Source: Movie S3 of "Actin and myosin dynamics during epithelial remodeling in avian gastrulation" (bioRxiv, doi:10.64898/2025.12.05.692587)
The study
The authors made transgenic Japanese quail lines reporting actin and myosin, and used fast, high-resolution confocal imaging of live embryos cultured outside the egg to follow both proteins as epithelial cells rearrange, divide and leave the epithelium around gastrulation.

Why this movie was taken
It is a close, fast view of epiblast cells in the region where the primitive streak forms, where cells intercalate. The embryo is stage HH 3, with no drug treatment stated. Myosin-tdTomato (magenta) is a tagged myosin regulatory light chain; LifeAct-mNeonGreen (green) labels actin filaments. Panels, top to bottom: merge, myosin, actin, all of the same field. A white arrowhead marks the place of interest. Frames are 4.6 s apart; the printed clock (hour:min:sec) runs from 00:00:00 to 00:12:34. Scale bar 5 µm. By the end the image is tilted and shifted with black borders, probably from drift correction, though the paper does not say so.

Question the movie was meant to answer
How are myosin and actin distributed at cell junctions and across the apical surface over time, and how does this relate to changes in junctions and cell neighbours?

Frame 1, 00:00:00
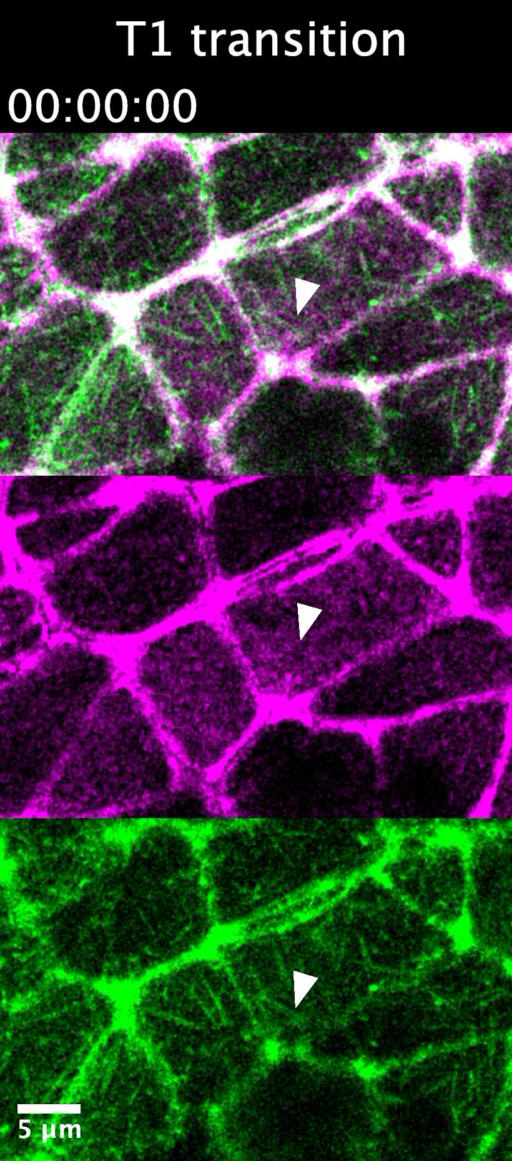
These epiblast cells form an epithelial sheet, seen at its apical face, whose cells must exchange neighbours to build the primitive streak. Each cell carries a cortical belt of actin filaments and myosin II, coupled through adherens junctions to its neighbours' belts. Myosin pulling on actin tenses the contacts. In other epithelia, a T1 transition occurs when a contact shrinks until four cells nearly meet, then a new contact grows between cells that were previously apart. The movie asks whether junctional belts, the apical (medial) network, or both accompany such a swap.

At the start, myosin is concentrated at contacts and vertices, and aligned contacts join into a thick, actin-rich cable crossing several cells. Along one long contact it splits into roughly parallel strands, probably the belts of the two adjoining cells. Actin also forms fine, straight bundles across many apices, where myosin is sparser and grainy.

Below the arrowhead, the marked cell meets the cell beneath it at a very short, myosin-rich contact, while actin there is patchy. Myosin is also slightly raised in the marked cell's apex. This contact may be the one about to remodel, but one frame cannot show whether it is shrinking or growing, and saturated myosin signal hides differences among the brightest junctions.

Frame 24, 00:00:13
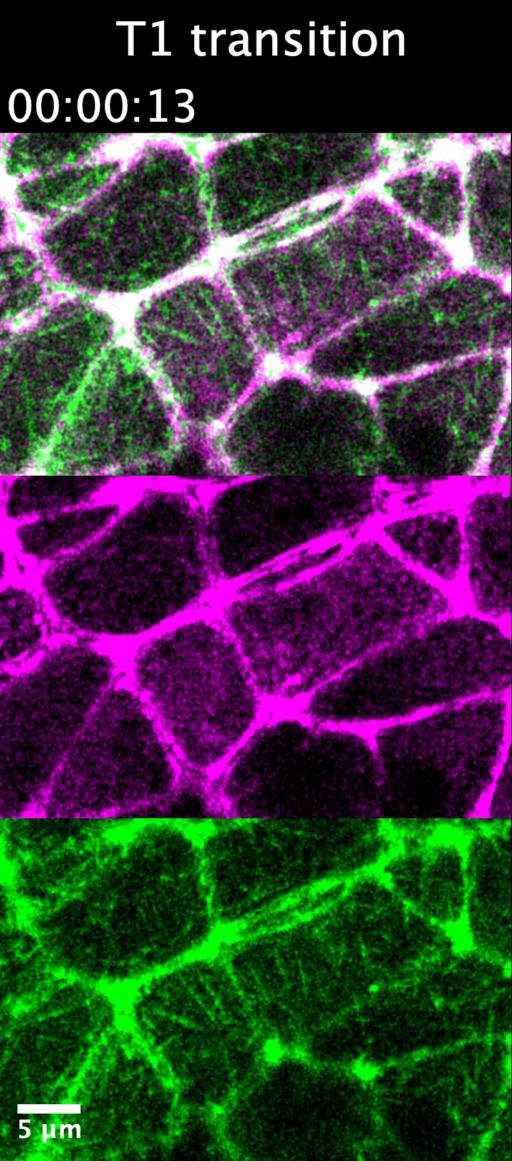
The contacts between these cells have not swapped in 13 s: the marked cell still meets the cell beneath it across the same short, myosin-rich contact. What has changed is the marked cell's apical cortex. Its diffuse, grainy myosin now includes a compact cluster just inside the membrane, beside that contact. Myosin II filaments can gather into such a patch within seconds, by local activation and assembly or by actin flow sweeping existing filaments together; two time points cannot tell these apart. In other epithelia, medial clusters that pull or flow toward a junction help shorten it, but whether this one is moving or pulling is not yet visible.

Fine actin bundles also stand out more clearly across the apices of the marked cell and its neighbour, many running roughly crosswise to the thick cable. They have probably reorganized, though a slight focus change could contribute. No matching actin clump accompanies the myosin cluster, while junctional actin remains concentrated at the vertices.

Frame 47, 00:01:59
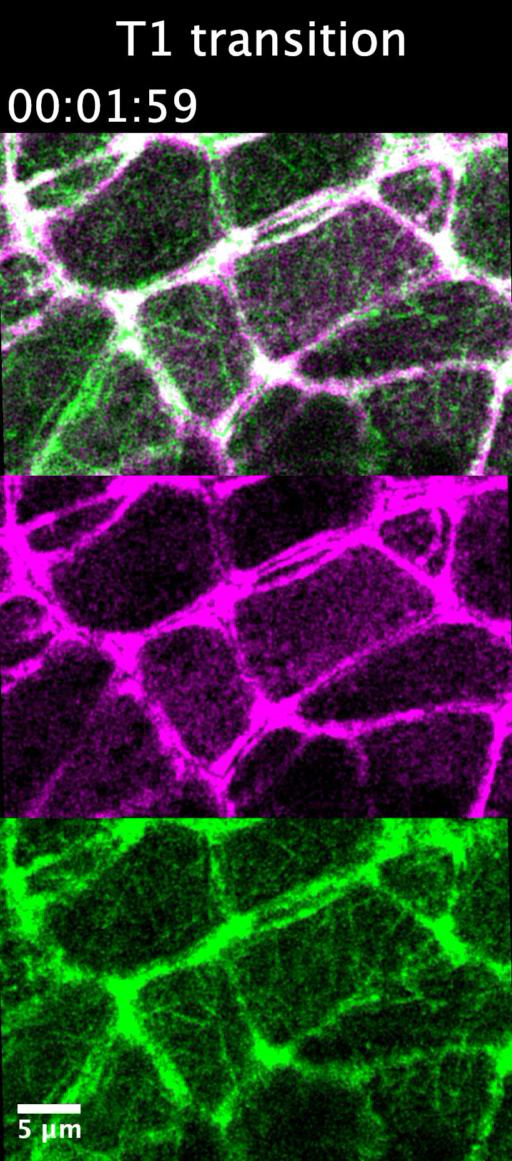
The marked cell has lost its medial myosin cluster into the short contact below it: the cluster touches the junction within about 20 s, shrinks to a stub, and is gone by about a minute. That fits flow or attachment to the junctional belt, though local disassembly could also contribute. The contact has not swapped, but it begins to shorten, from about 2.1 to 1.6 µm. Its actin changes from a small spot to a broader, denser accumulation overlapping the myosin, while the actin focus at the next vertex along fades. Filaments are probably being reinforced at one node and lost at the other.

The belts also reorganize elsewhere. Along the marked cell's lower long side, myosin now resolves into two strands, probably one per adjoining cell. In the small triangular neighbour, myosin puncta appear inside one contact, followed by a curved strand, suggesting a belt that has peeled inward or newly assembled. In the cell beneath the marked cell, a faint myosin line starts to cross the dark apex after about 00:00:50, either a belt leaving its junction or a boundary between two apices.

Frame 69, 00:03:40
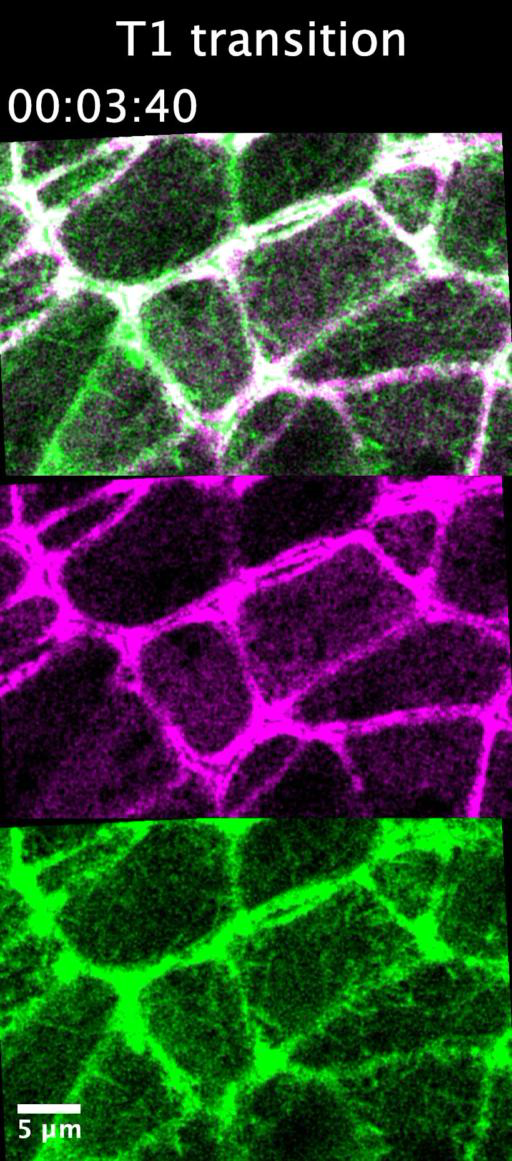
The short contact beneath the marked cell keeps shrinking, from about 1.6 to 1.0 µm, which brings its four cells close to a shared vertex; no new contact is clear yet. Myosin stays dense at the node, and the dense actin focus widens from roughly 4 to 8 µm². LifeAct also brightens across the sheet, so part of that gain may be a focus change, but the node at least keeps its filaments while the contact contracts.

Belts elsewhere separate and rejoin over tens of seconds. On the marked cell's upper side, actin resolves again into two strands, as at the start, matching the split myosin and supporting the idea of one belt per adjoining cell. The lower side goes the other way: its paired strands become nearly one. In the triangular neighbour, the inner myosin strand disappears, probably merging with the contact or disassembling. In the cell beneath, the faint myosin line strengthens and sets off a lens-shaped domain.

The small cell to the left rounds its lower corner, its myosin belt curving inside the vertex. Tension along that belt probably pulls it inward while the junction itself stays anchored.

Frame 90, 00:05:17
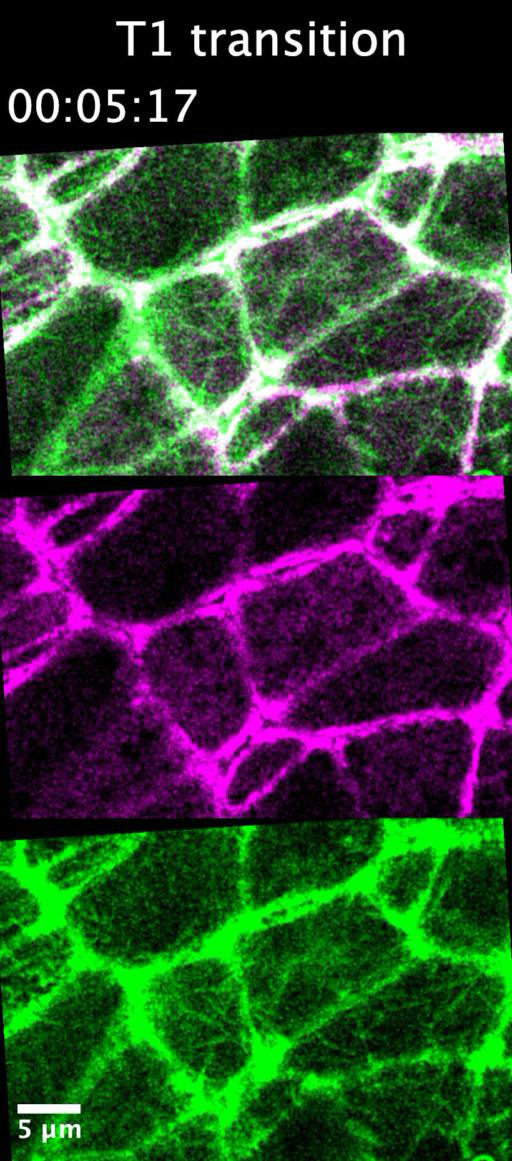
The marked cell probably parts from the cell beneath it in this interval, completing a T1. Their shared edge falls to nothing between about 00:03:05 and 00:04:25, and by 00:05:17 the small left cell and the elongated cell face each other across a short, dense bar about 1.7 µm long. Thick overlapping belts hide the membranes, so the exchange is timed only to within a minute or two. Node myosin persists but looks less compact, while actin there stays broad and dense, suggesting that both the contracting contact and its replacement are held by the same filament-rich anchor.

The small cell to the left draws its rounded lower corner back to a point within about a minute, as its inner myosin belt rejoins the vertex. The belt's detachment was reversible. That cell's left-hand contact now carries abundant actin but thin, grainy myosin, so filament density alone does not predict motor load. Fine, straight actin bundles also become clearer across its apex, probably remodelling of the medial network, though a slight focus shift could contribute.

Just below the node, the lens-shaped domain keeps its now stronger myosin outline, either a narrow cell apex or a belt separated from its junction.

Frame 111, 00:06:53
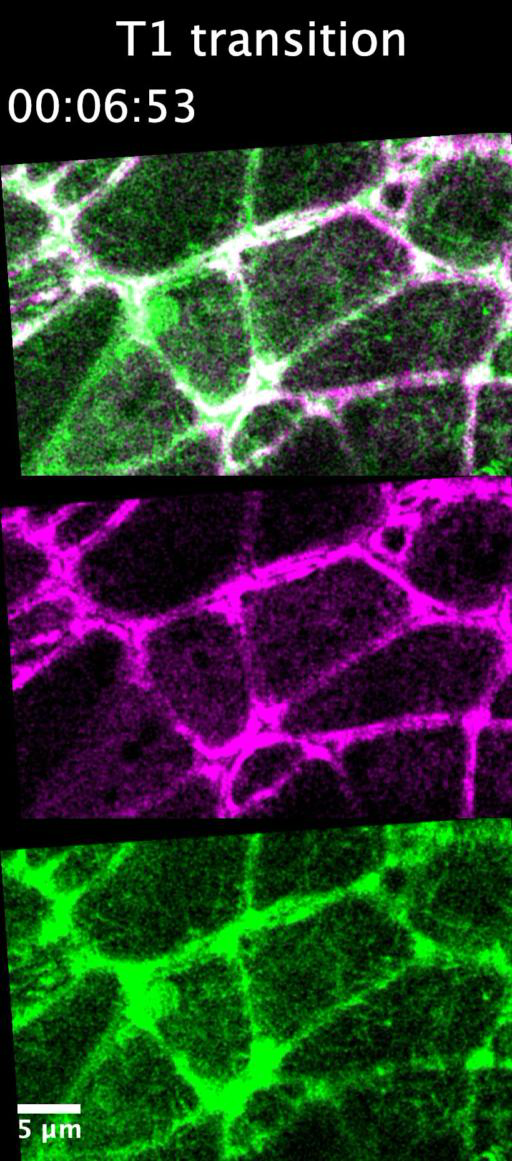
The small triangular neighbour is closing its apex. Over about a minute and a half its opening shrinks from roughly 5 µm across to a rounded pore of about 2 µm, mostly after 00:05:49, while a compact myosin ring stays around it. Actin on its far side instead breaks into a looser mesh, and the cell beyond becomes rounder and occupies the vacated space. A contracting ring probably drives the closure, possibly helped by that neighbour's expansion. Apical constriction before the cell leaves the sheet is one possibility, but its deeper body is out of view. The inner strands seen earlier may have been precursors of this ring.

Beneath the marked cell, the contact that replaced its lower edge lengthens from about 1.7 to 2.8 µm. The node opens into a four-armed myosin figure: its upper arms meet at the marked cell's tip, and a bar leads down to the belts around the lens-shaped domain. Actin is densest along this bar and the small left cell's lower edge, as expected if filaments support the growing contact. At that left cell's opposite end, actin spreads from the junction into its apex without matching myosin, again separating filament build-up from motor recruitment.

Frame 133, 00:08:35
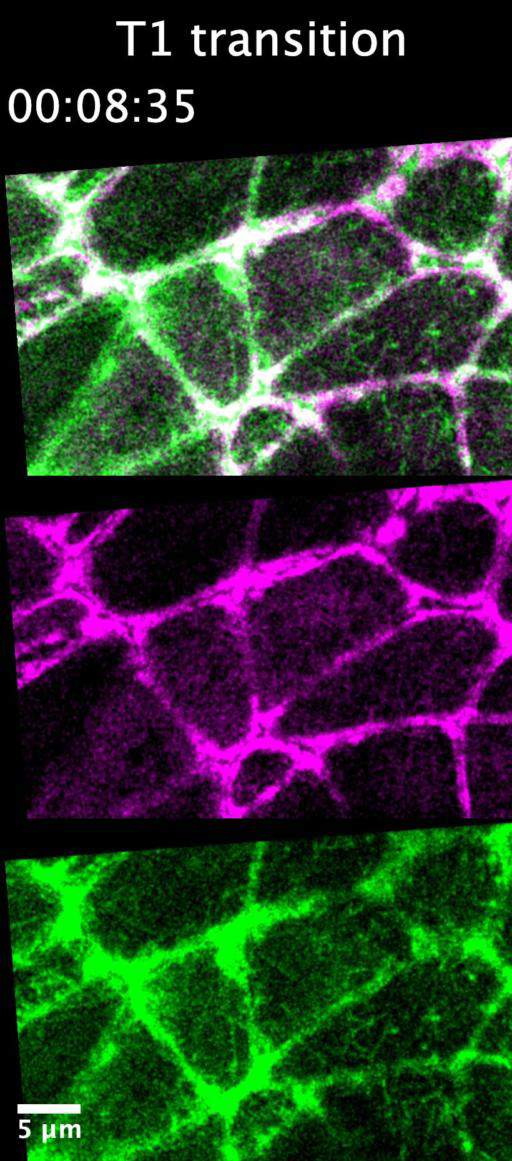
The small triangular neighbour finishes closing its apex. Its roughly 2 µm pore narrows steadily and is nearly filled by about 00:07:44, and the myosin ring collapses into a compact spot that persists. Actin fills the former gap only diffusely, so myosin stays concentrated without a matching dense actin focus. Ring contraction probably drove the closure. Loss of the apex from the surface fits a cell leaving the sheet, but its body could still lie below this plane.

The marked cell recruits medial myosin again: around 00:07:00-00:07:30 clumps of myosin, this time with actin, appear in its apex just inside the tip and then fade. The new contact below that tip shortens slightly, from about 2.8 to 2.1 µm, so this pulse does not visibly lengthen it. Node actin thins and myosin opens into a V.

Nearby, the rounded cell and the elongated cell beneath it show their shared contact opening into two myosin strands, probably their separate belts. The small left cell loses its broad apical actin patch within about a minute, while fine, straight bundles emerge across its apex; actin then builds at its upper vertex with the marked cell. The lens-shaped domain persists with a complete myosin outline, favouring a narrow cell apex over a peeled belt.

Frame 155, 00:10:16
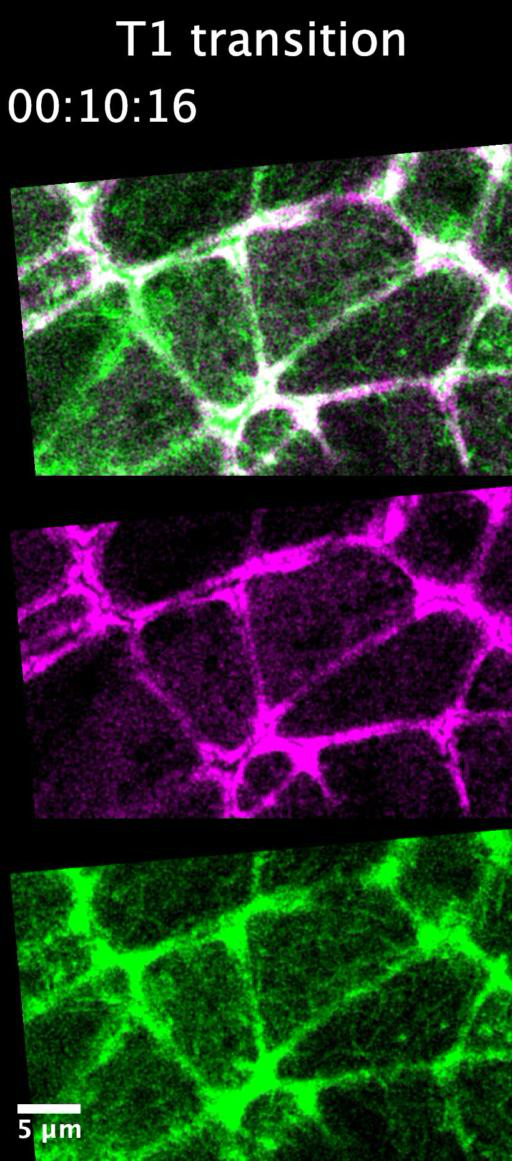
The rounded cell and the elongated cell below it are now contracting their shared contact. Their two myosin strands reconverge: the gap between them narrows from about 00:09:07 and is nearly filled by 00:10:16, leaving a thick, dense bar. The contact shortens from about 5 to 3 µm between vertices over the interval. Actin brightens into two foci at its ends, which move from about 3.7 µm apart at 00:09:07 to 2.3 µm at 00:10:16. Recruitment of both proteins fits contraction, which brings the marked cell toward the cell on its far side; they have not met, so this is at most the shrinking phase of a second T1.

The triangular neighbour's collapsed apex stays closed. Its myosin spot elongates, and a compact actin focus now joins it, so actin condensed there after myosin.

The small left cell loses the actin patch at its upper vertex, while its side facing the marked cell becomes a straight, continuous myosin line, probably a tensed contact. At its lower end, paired myosin strands separate it from the lens-shaped cell, and its new contact with the elongated cell holds at about 2 µm.

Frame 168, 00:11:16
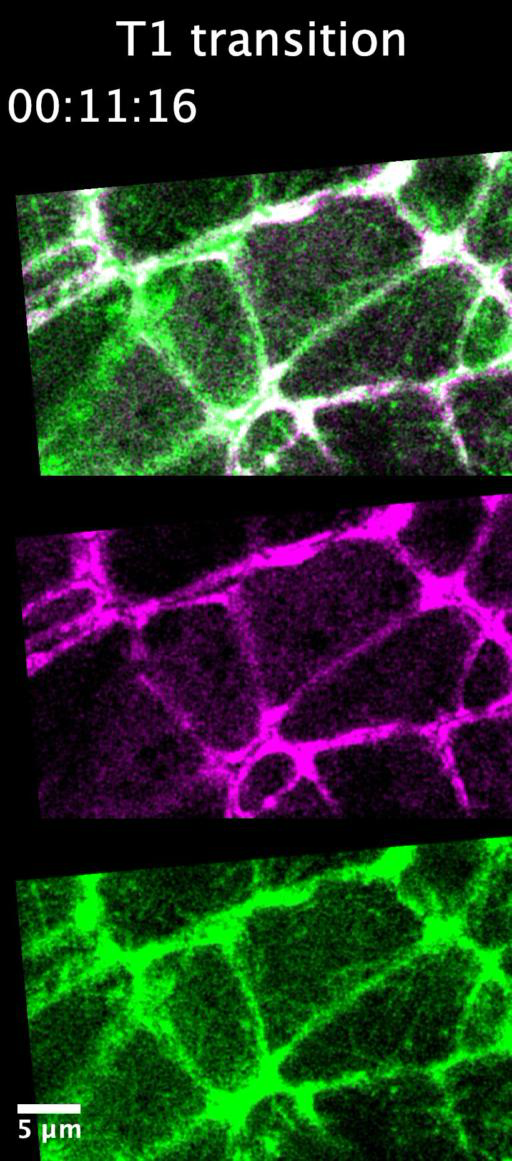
The rounded cell and the elongated cell below it are losing their contact, which now looks like a second T1 in the making. Their dense bar contracts into a compact node about 2-3 µm across, mostly after 00:10:34; the actin foci at its two ends draw from about 2.3 to 1.3 µm apart, and the rounded cell's broad base tapers to a point. The marked cell and the cell on the far side are thus drawn toward what looks like a four-way vertex. Myosin and actin both stay concentrated there, consistent with junctional contraction; no new contact between the approaching cells is resolved. The rounded cell also retains actin just inside its tapering base with little matching myosin, perhaps a local medial network.

The small left cell's side facing the marked cell loses some myosin and bows toward the marked cell, while actin remains, suggesting that its straight, tense state was brief. At its opposite side, an actin patch spreads into the apex while the already thin junctional myosin breaks up, repeating the earlier mismatch between filaments and motor. The triangular neighbour's apex stays closed.

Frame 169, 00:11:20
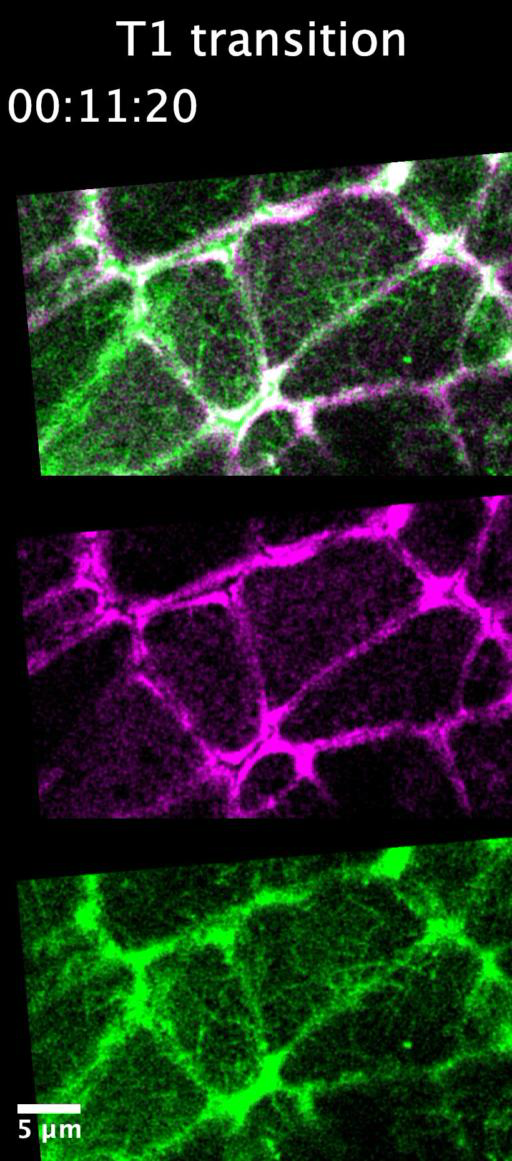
The cells have not exchanged neighbours in these 4.6 s: the rounded cell and the elongated cell below it still converge on the same compact node, dense in both proteins, and no new contact opens between the marked cell and the cell on its far side.

Many belts and apical bundles sharpen at once across the sheet, so a small focus shift is likelier than simultaneous remodelling. The sharper plane does show how the contacts are organized. Along the small left cell's lower edge and part of the thick cable, two myosin strands flank an actin-rich core. Each adjoining cell probably keeps its motors slightly inside the membrane, with filaments dense at the shared junction between them. Fine actin bundles also cross the marked cell's apex without matching myosin.

The small left cell's opposite side again carries clear, though interrupted, myosin, and its diffuse apical actin looks weaker, so the thinning and spreading I described at 00:11:16 may partly have been focus. Beyond it, actin forms a continuous, myosin-poor band between the two outer cells.

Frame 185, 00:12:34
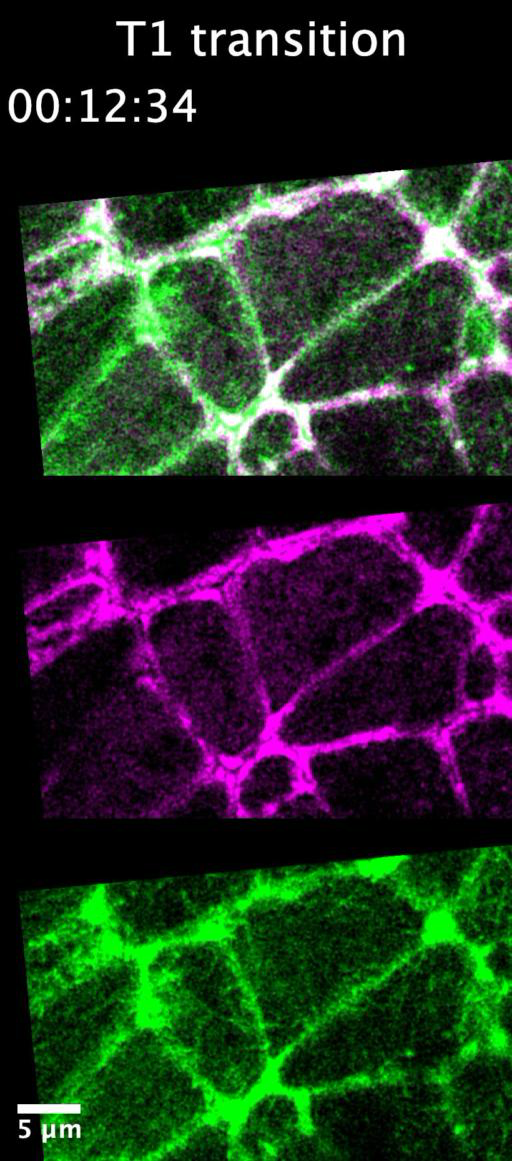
The rounded cell and the elongated cell below it end the movie drawn into a nearly four-way vertex. Their contact falls from about 2 µm to under 1 µm, and actin there condenses from a patchy cluster into one compact focus overlapping the persistently dense myosin. This fits the end of junctional contraction, the first half of a T1, but no contact between the marked cell and the cell beyond is resolved.

The small left cell bows further toward the marked cell. Along the upper part of that bowed side, actin lies a few tenths of a micrometre nearer the small cell and myosin nearer the marked cell, perhaps because the two adjoining belts carry different motor loads. At its opposite end, actin again spreads into the apex; junctional myosin there first recovers, then thins after about 00:12:11, so the mismatch fluctuates. Fine apical bundles fade, though focus could contribute.

Myosin and actin both strengthen along the elongated cell's lower edge, by about a fifth to a quarter, part of which could be focus. Beyond that cell, a small apex narrows within its myosin outline, possibly another constriction.

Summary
Epiblast cells exchange neighbours within an intact sheet, using junctional actomyosin belts coupled by adhesions. Dense myosin accompanies shrinking contacts, while neighbouring belts separate and rejoin. In the marked cell, a medial myosin cluster appears by 00:00:13 and reaches its short lower contact within about 20 s. That contact then shortens from about 2.1 µm to 1.0 µm by 00:03:40 and is lost between about 00:03:05 and 00:05:00. The small left cell and the elongated cell replace it with a new contact that reaches about 2.8 µm by 00:06:53 and then holds near 2 µm. This is probably a completed T1, though thick overlapping signal hides the membranes. A second medial pulse, of myosin and actin together, appears at the marked cell's tip around 00:07:00-00:07:30. The triangular neighbour closes its apex between about 00:05:49 and 00:07:44. From 00:08:35, the rounded and elongated cells shrink their contact from about 5 µm to a nearly four-way vertex, unresolved at 00:12:34.

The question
The movie answers this partly. Myosin concentrates in junctional belts and vertices, often as two strands, one probably per cell, around an actin-rich core (00:11:20). Apical myosin is mostly sparse and grainy, while actin forms fine bundles and changing patches. At the marked node, dense myosin is present from the start and actin builds up as the contact shortens; both remain through the exchange (00:00:00-00:06:53). The later contraction also gathers both proteins, with two actin foci drawn together into one (00:09:07-00:12:34). In chick epiblast, junctional tension depends on myosin and is highest along the direction of intercalation (PMC7033729), so contraction by these belts is plausible here. The first medial pulse preceded shortening and the second followed the swap without lengthening the new contact, so their contribution is uncertain. Saturation, a general dimming of myosin by about a quarter, focus shifts and absence of a membrane or tension marker prevent causal conclusions.

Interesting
1. The triangular cell's apex closes inside a myosin ring, leaving a spot that actin joins later (00:06:53-00:10:16). In the same study's movie of ingression, small apices beside the marked cell close inside similar myosin rings, whereas the extruding cell fills its whole apex with both proteins. That favours ingression, but an apex withdrawing while its body stays below is possible. Closure is clear; the cell's fate is not. Deep z-stacks with sparse membrane labelling, and laser cuts of the ring, would test this.

2. The small left cell's outer side repeatedly gathers actin that spreads into its apex, while junctional myosin there falls further than the general dimming until about 00:11:16 and then fluctuates (00:05:17-00:12:34). Branched or protrusive actin, or low Rho activity, could explain this. The mismatch is fairly secure, its cause speculative. Arp2/3 inhibition, a Rho sensor and recoil after laser cuts would test it.

3. Paired belts separate and rejoin within tens of seconds to minutes (00:03:40, 00:05:17, 00:10:16). Reversible detachment from adhesions might let contacts remodel without breaking the sheet. I am moderately sure they separate, less sure of the function. Imaging membrane and E- or P-cadherin alongside myosin, with α-catenin perturbation, would test it.

